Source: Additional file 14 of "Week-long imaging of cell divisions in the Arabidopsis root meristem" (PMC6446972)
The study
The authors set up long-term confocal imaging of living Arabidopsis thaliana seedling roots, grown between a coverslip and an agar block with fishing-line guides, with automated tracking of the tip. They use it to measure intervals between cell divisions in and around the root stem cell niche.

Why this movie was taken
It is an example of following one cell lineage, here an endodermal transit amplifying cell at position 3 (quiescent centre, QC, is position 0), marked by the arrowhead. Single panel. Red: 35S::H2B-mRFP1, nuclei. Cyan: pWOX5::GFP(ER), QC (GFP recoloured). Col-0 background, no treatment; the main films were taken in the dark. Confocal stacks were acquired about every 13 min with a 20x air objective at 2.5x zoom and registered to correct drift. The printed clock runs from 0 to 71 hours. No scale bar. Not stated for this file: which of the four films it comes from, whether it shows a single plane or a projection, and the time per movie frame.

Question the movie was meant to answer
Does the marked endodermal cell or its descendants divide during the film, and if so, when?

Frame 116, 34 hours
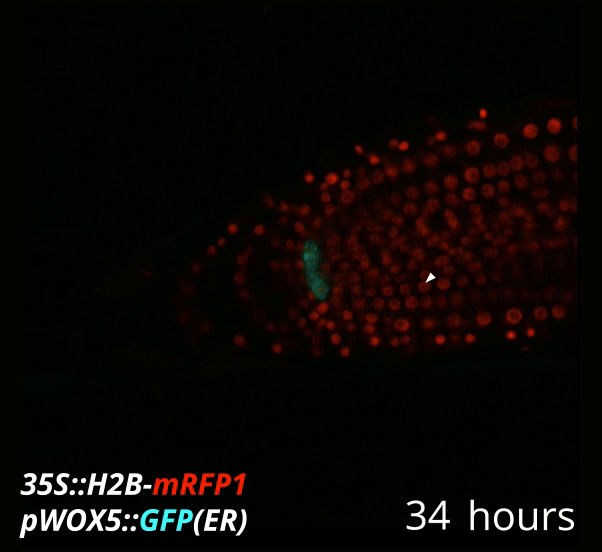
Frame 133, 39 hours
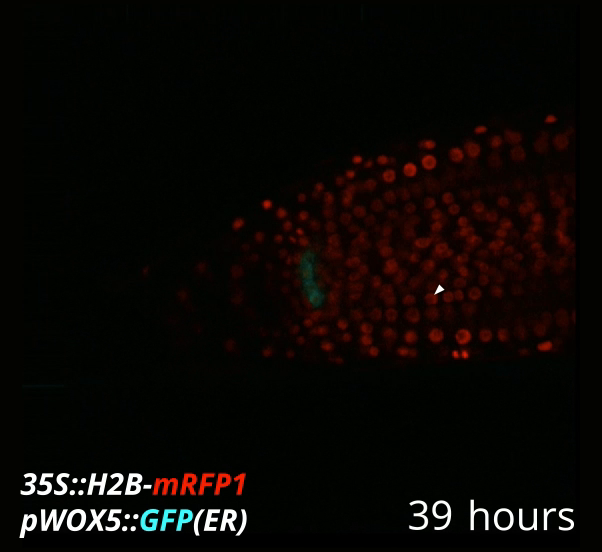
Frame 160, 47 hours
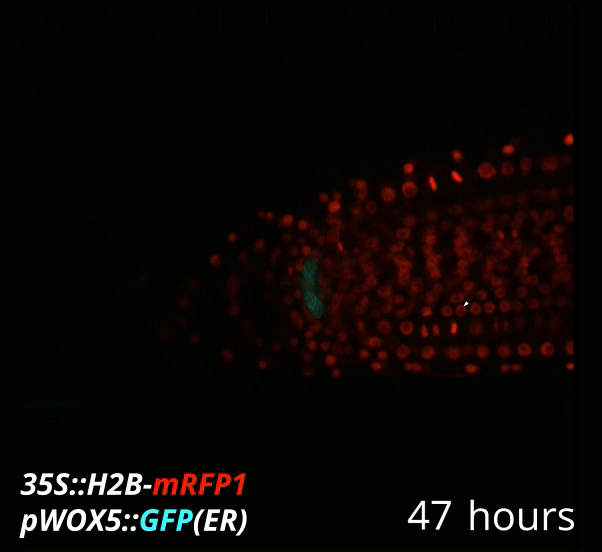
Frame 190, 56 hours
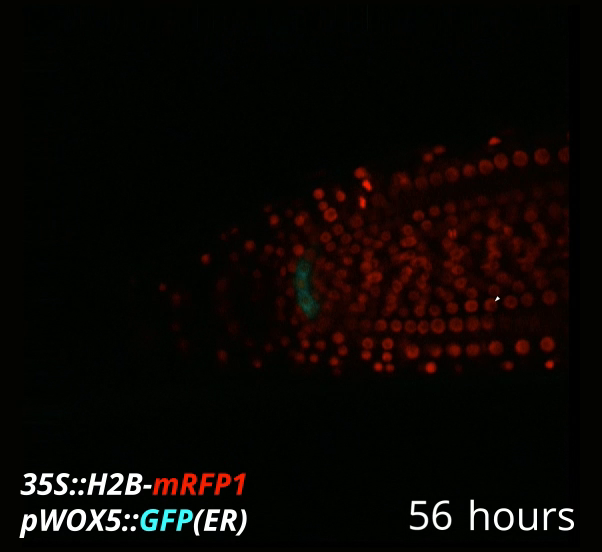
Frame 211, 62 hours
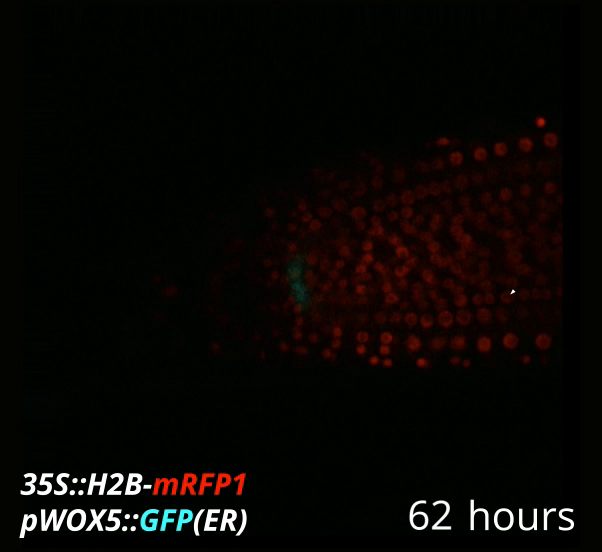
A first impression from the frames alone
Short burst of mitosis across several layers and both flanks at about 47 hours. At 47 hours many cells are in mitosis at once. The marked cell's probable QC-side sister has condensed chromatin. Just outside it the adjoining file holds an anaphase pair beside a metaphase plate. Two neighbouring outer cells on the opposite flank hold plates at almost the same distance from the QC, and there are one or more stele figures. Two frames earlier only one or two figures are clear, and four frames later none is obvious. Within-file ancestry cannot easily explain synchrony across opposite sides of the root. I infer either chance or a brief cue acting on a transverse zone, for example a mechanical, hormonal or temperature transient that releases cells waiting in G2.

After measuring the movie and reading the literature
Brief cluster of root cell divisions, probably chance
At about 47 hours, seven cells in several layers of one optical slice of a growing root were dividing at once, but across 132 detected divisions in this film and 150 in a second one, different cell files did not divide together more than chance predicts, so no shared trigger is demonstrated.

The decisive test, counting mitoses through the whole depth of the root, could not be run: only one slice is shown, and the late frames of the same root's projection (Additional file 7) do not register to it. What follows concerns one event in one slice.

The divisions are genuine. Frame 160 (47 h) holds 7 mitoses: two plates in the upper outer file, an anaphase and a plate in the probable cortex, a condensing endodermal nucleus, and two stele figures. Most are in anaphase or telophase one frame later. The detector finds 6 of the 7, against a mean of 0.68 per frame over 240 frames. Of 7 divisions starting in frames 160-161, 5 lie 109-145 px from the quiescent centre.

Three details need correction. The condensed endodermal cell is not the marked cell's sister, which is in interphase; it is the next cell towards the quiescent centre. The rise is less abrupt than claimed, with 4 divisions already visible in frame 156. The displayed slice changes on both sides of frame 160 (correlation 0.76, median 0.90), though this cannot create the figures.

Is a shared trigger needed? Some numbers favour one. With independent timing the single-frame peak has p = 0.005 (0.025 over two frames, 0.24 over three). Counting cells in a 40 px axial band, the scan picks out this burst at p = 0.014-0.09 over two or six frames. But a transverse cue should align different files, and that is not seen. Counting distinct files, the burst is ordinary (p 0.90-1.0), and cross-file pairs match expectation: 30 against 30.3 within one frame here, 25 against 21.4 in Additional file 12. The authors' counts for four films are no more variable than Poisson. So the excess comes from neighbours within a file. That these are sisters is untested: their mothers could not be traced, and same-file synchrony was not raised overall (3 against 5.9).

The paper samples mitoses every 2 h, with 3 at 46 h and 4 at 48 h in the 72 h film, straddling the peak. Its tissue-specific, widely spread intervals would tend to desynchronise files. PMC11706681 already reports bursts and small clusters of mitosis in intact Arabidopsis roots, and concludes that they are not random; my two single-plane films do not show that, perhaps because they see less of the root.

I conclude that the cluster is real, a new instance of a known kind, and best read as a chance peak enlarged by same-file neighbours. A one-off transverse cue is unsupported but not excluded.

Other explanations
(a) One-off mechanical, hormonal or thermal cue releasing G2 cells in a transverse zone (about 0.10). For: cell-level scan p 0.014-0.09, 5 of 7 in one band, both flanks. Against: no excess of distinct files (p 0.90-1.0) and no cross-file excess in 2 of 2 films tested. A single event cannot exclude it.
(b) Slice change alone creates the burst (about 0.03). For: low frame-to-frame correlation on both sides of frame 160. Against: in the lower files the same cells are in interphase at 159 and in anaphase/telophase at 161-162.
(c) Common ancestry of the whole group (below 0.02): separate files and flanks; it could explain only pairs within a file.
(d) Image artefact (below 0.02): no identical consecutive frames; figures progress through mitosis.

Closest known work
PMC11706681 (opened, passages only): light-sheet imaging of CYCB1;1::GFP every 15 min in intact and regenerating Arabidopsis roots. Same: isolated bursts of mitosis over a baseline and small spatial clusters of 2-4 events, also in intact roots; it concludes that events are not independent, which runs against my chance reading. Differs: 3D, G2/M reporter, no assignment to tissues or axial level. Left as new: at most one example with tissue positions and mitotic stages seen directly.
PMC6446972 (source, opened): median-section counts fluctuating between 0 and 9.
PMC3120859, PMC6877711, PMC7941913 (not opened, search listing only): imaging or tracking of root divisions.

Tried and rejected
Full-depth test with Additional file 7: same root early (correlation 0.52, 0.49, 0.43 at main frames 1, 46, 80) but late matches only 0.07-0.12, because the projection is dominated by nearer nuclei (inference). Drift-edge alignment was ambiguous; a first registration scan returned no output. The detector on the projection had edge false positives and misses, so is not relied on. About four plates appear together by eye in projection frame 168 (49 h); they could not be matched to the burst and would not argue against clustering. Mothers of the dividing neighbours could not be traced. Duplicate frames: none.

